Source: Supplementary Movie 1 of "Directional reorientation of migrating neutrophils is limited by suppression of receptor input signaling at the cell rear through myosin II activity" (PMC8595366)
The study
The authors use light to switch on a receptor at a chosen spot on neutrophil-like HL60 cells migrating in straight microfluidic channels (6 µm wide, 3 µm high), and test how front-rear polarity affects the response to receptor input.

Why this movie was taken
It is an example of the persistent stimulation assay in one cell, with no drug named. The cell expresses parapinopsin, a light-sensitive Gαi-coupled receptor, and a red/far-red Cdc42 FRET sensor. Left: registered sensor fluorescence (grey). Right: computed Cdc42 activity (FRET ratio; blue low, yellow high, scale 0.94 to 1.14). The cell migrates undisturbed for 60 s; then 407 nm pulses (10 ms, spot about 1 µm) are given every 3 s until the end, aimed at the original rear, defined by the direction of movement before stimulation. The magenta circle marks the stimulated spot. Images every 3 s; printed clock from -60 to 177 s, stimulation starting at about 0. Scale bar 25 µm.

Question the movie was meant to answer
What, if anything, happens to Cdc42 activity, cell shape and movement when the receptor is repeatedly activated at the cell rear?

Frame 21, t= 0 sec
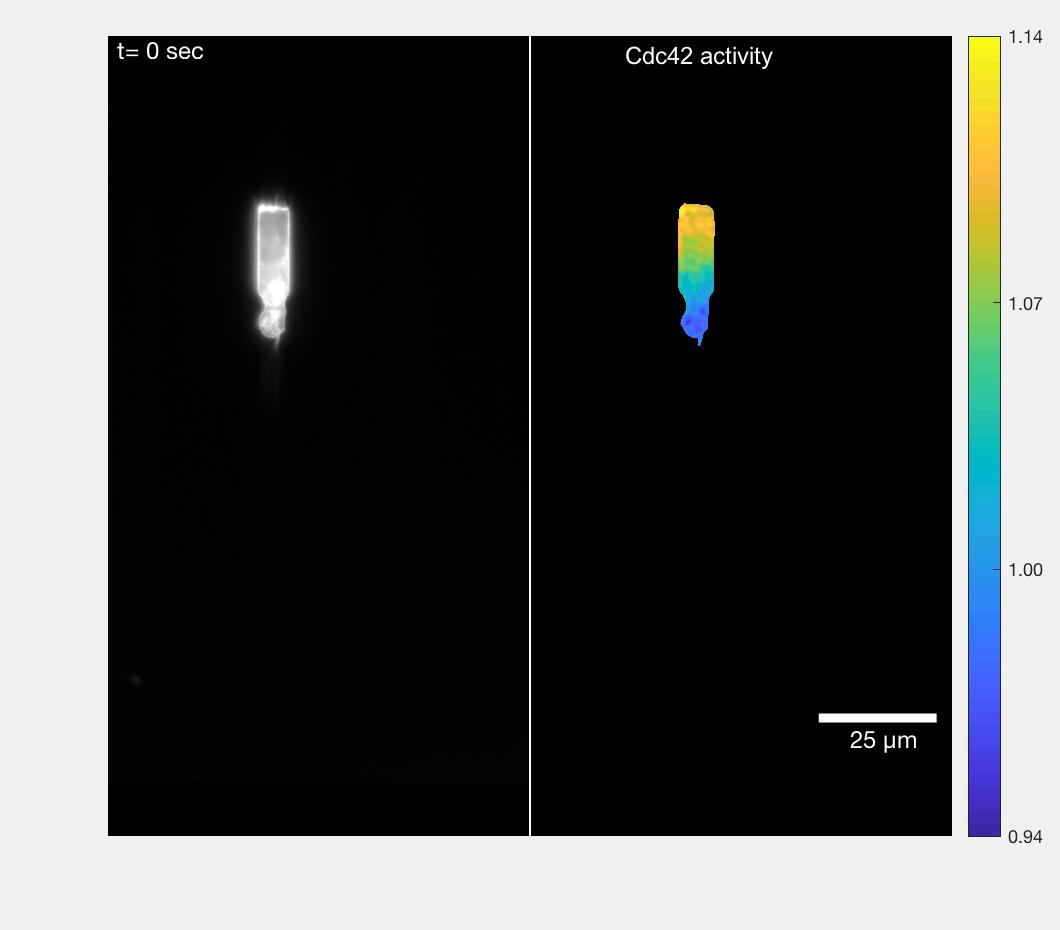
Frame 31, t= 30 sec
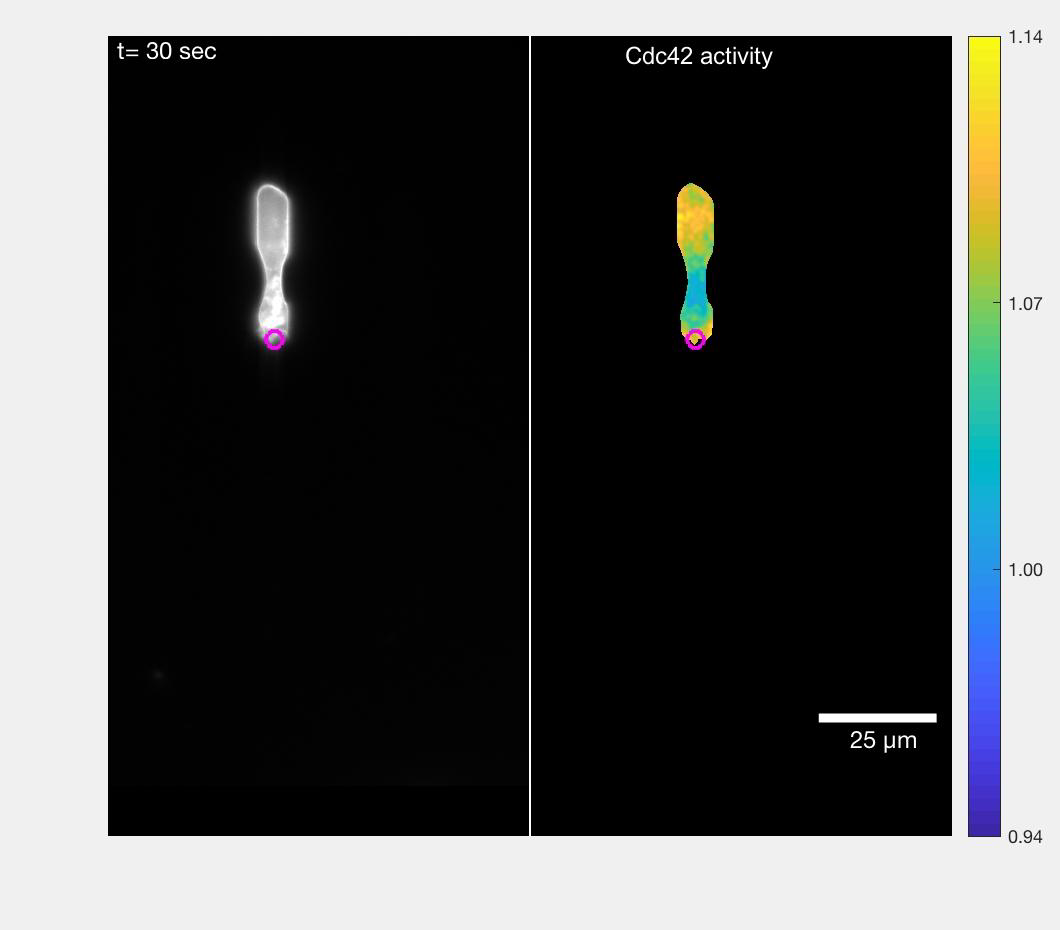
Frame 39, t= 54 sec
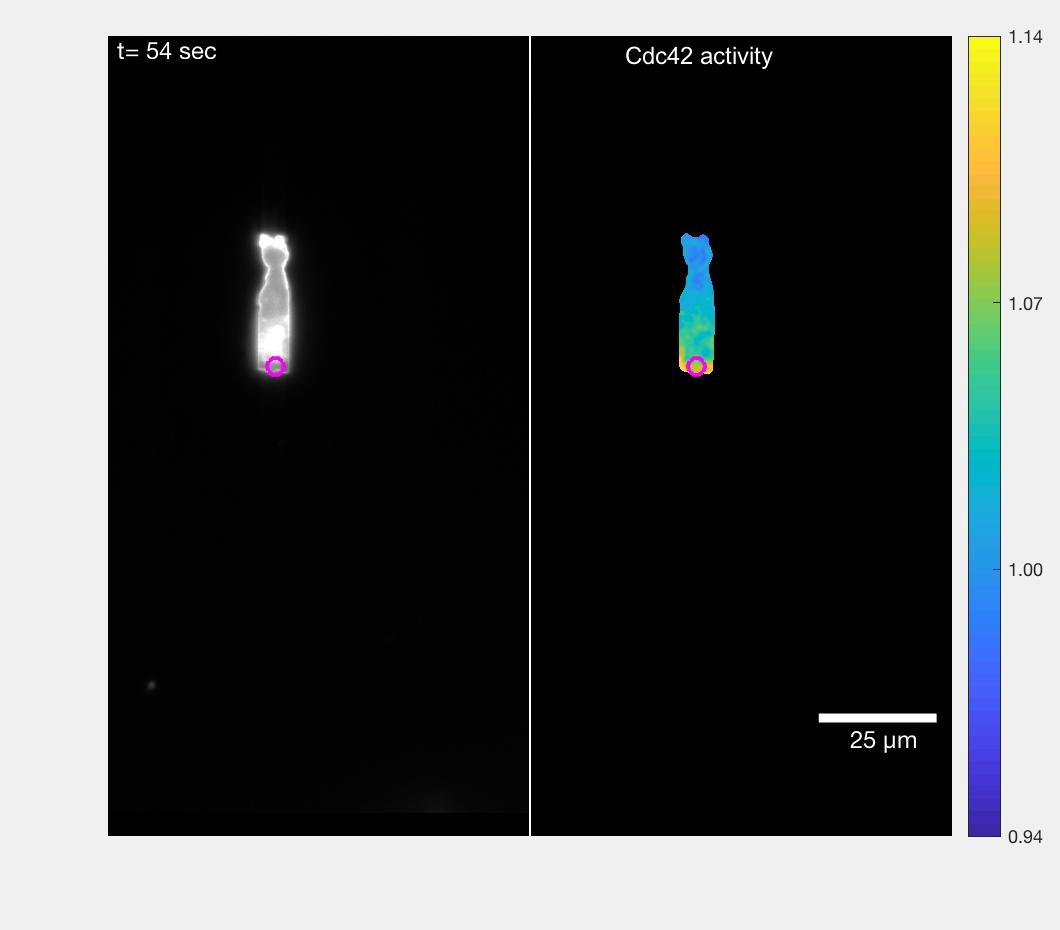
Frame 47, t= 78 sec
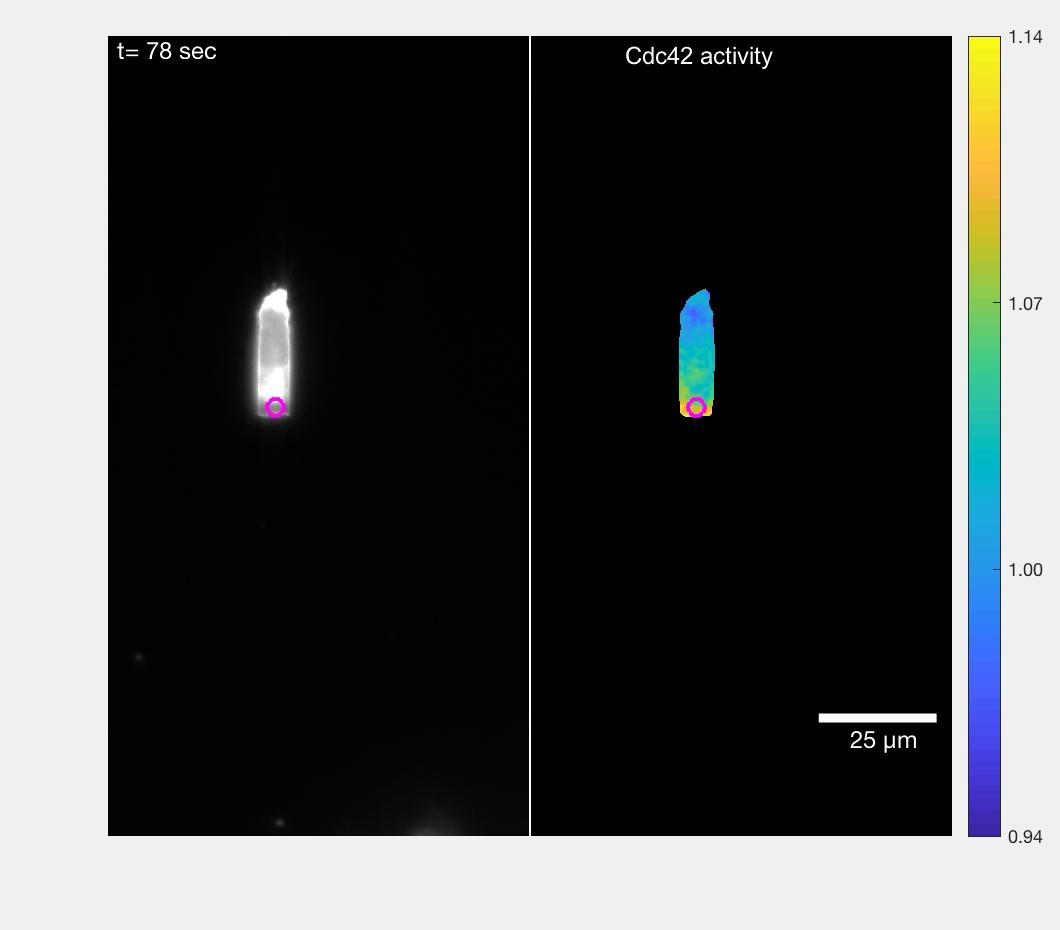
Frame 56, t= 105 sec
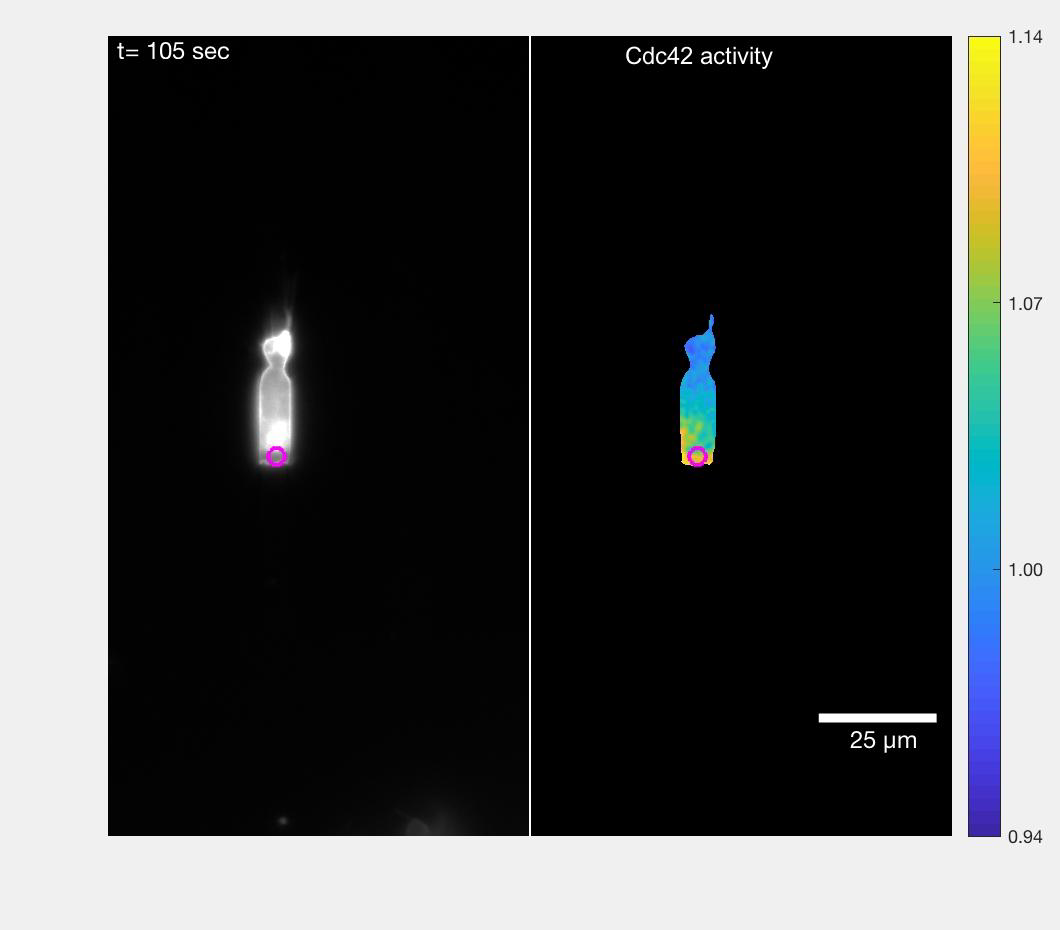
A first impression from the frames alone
The old front loses Cdc42 activity as one compartment, before it retracts. Seen: at 33 s the old front is still near 1.10. By 39 s it is near 1.06 over roughly its first 10-15 µm, with almost no internal gradient, and it reaches about 1.01 by 51 s. The tip moves back only about 1 µm before the ratio falls, and most of the collapse comes later. I see no low-activity wave crossing from the waist. The stimulated end has already been high since about 24 s, so its rise alone does not set off immediate shutdown. Shutdown comes when the cell is longest, about 35 µm. Known: in HL60 cells with split fronts, stretching correlates with falling front Cdc42 [PMC10150694]. Inference: a fast, cell-wide signal such as membrane tension, or a limiting component crossing a threshold, fits a near-uniform switch-off better than slow diffusion of an inhibitor from the rear. With 3 s sampling, a fast wave could be missed.

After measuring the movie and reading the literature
Old front switches off nearly together, one cell
When light at its rear makes a crawling neutrophil-like cell reverse, one cell of the three that lost their old front lost its Cdc42 activity almost together over about 15 µm as the tip began to pull back, while the other two lost it from the inner side first.

The tests that would settle the cause cannot be run: no movie measures or alters tension, and only three cells with a Cdc42 sensor lose their front. Of those three, one shows the near-simultaneous loss the first reader described; two do not.

What is seen. A neutrophil-like cell crawling in a channel is driven by light to reverse. Its front 12 µm falls from a ratio of 1.104 at 27 s to 1.012 at 51 s, far above noise. Measured from the tip, half-drop times over 16 µm lie between 38.9 and 41.3 s, with slope -0.04±0.07 s/µm; delays of 0.1 s/µm or more planted in synthetic data were recovered to about ±0.05. Other cuts of the data are less tidy: a shorter fit window gives a slight inner-first trend, and at fixed channel positions deeper regions fall later. A fast wave could still hide.

What needs trimming. The loss leads retraction by only one or two frames. The tip stopped advancing at 24 s, and about 30% of the fall is done when it has moved back 0.4 µm. The flat front profile was there before the fall, so it does not identify a switch.

What goes against the interpretation. In Movie 3, the strong responder lost its inner front at about 23 s and its tip at about 34 s; the reversed cell was also inner-first, with noisier fits. Peak stretch was 22% in the main cell, 10% in the strong and 7% in the reversed, while the medium responder stretched 22% and kept its tip. All three losing cells show sustained tip loss at 33 s, whatever their stretch, and close to their own length peak. Stretch may contribute; a simple length threshold fits poorly. The centre-stimulated and non-responding cells kept their tips, so bleaching is unlikely.

What is already in print. Fig. 1b appears to show this same cell. Fig. 2 plots front decline, stalling and length peak for 78 reversers, and the text says the effect reached the old front only once the cell was stretched, favouring mechanical coupling. Fig. 3a displays the Movie 3 cells; average kymographs show whole-front loss with a curved edge. The later split-front paper ties stretch to falling Cdc42.

Verdict: a fair description of one cell, with the finding and its mechanical reading already in the source paper. What is left is variation among three cells in how the front is lost, a weak lead to test on the authors' 78 reversers.

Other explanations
1. Competition for a limiting component. For: the front falls after the new end is high. Against simple sharing of active Cdc42: whole-cell mean falls too, 1.081 to 1.033, though the new active area is small. About 0.2; not separable from mechanics here.
2. Inhibitor or inactivation spreading from the waist, or a front domain shrinking from its inner edge. For: strong cell half-drop 23 s at 15 µm, 34 s at the tip, slopes -0.6 to -1.0 s/µm; reversed cell -0.8 to -1.9 s/µm. Against: not resolved in the main cell; fixed-frame fits in the reversed cell have errors of 5-14 s; inner bins have smaller falls and may mix in new-front signal. About 0.2.
3. Reduced protrusion or retraction causing the loss. For: tip stalls 6-9 s before the ratio falls; reversed cell's tip retracts slightly first. Against: about 30% of the main fall comes before more than 0.4 µm of retraction. About 0.1.
4. Optical or bleaching artefact. Against: fall of 0.09 in 24 s, absent at the tip in three cells imaged the same way. About 0.05.

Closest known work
PMC8595366 (source, opened at passages and figures): same cell and sequence, same mechanical reading; does not time the loss by position. PMC10150694 (opened at passages): HL60 split fronts; front Cdc42 declines gradually, correlates with stretching, mechanical coupling preferred; differs in geometry. PMC8595684 (opened at passages): same receptor and sensor, no distal Cdc42 fall within about 12 s of local stimulation, which speaks against a very fast global inhibitor; non-polarised or slow cells. PMC4900667 and PMC13279283 (abstracts only): membrane tension as long-range inhibitor of actin assembly, and as activator of Rho at the opposite side. Left over as new: only position-resolved timing in three cells and its variation.

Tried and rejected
First scale of 6.4 px/µm caught a panel edge; replaced by 4.68. Model-free 25/50/75% crossings fail deeper than about 12 µm. Downsampling the main movie does not create Movie 3's inner-first slope in the tip frame (+0.04 s/µm); in the fixed frame it gives +0.53 s/µm, opposite in sign. Fixed-frame fits for the reversed cell too poor to use alone. Movie 2 as a negative control: tip stays 1.09-1.12 with small dips after centre pulses. Not run, and needed: many reversers aligned on drop time, faster imaging, a tension reporter or osmotic change.

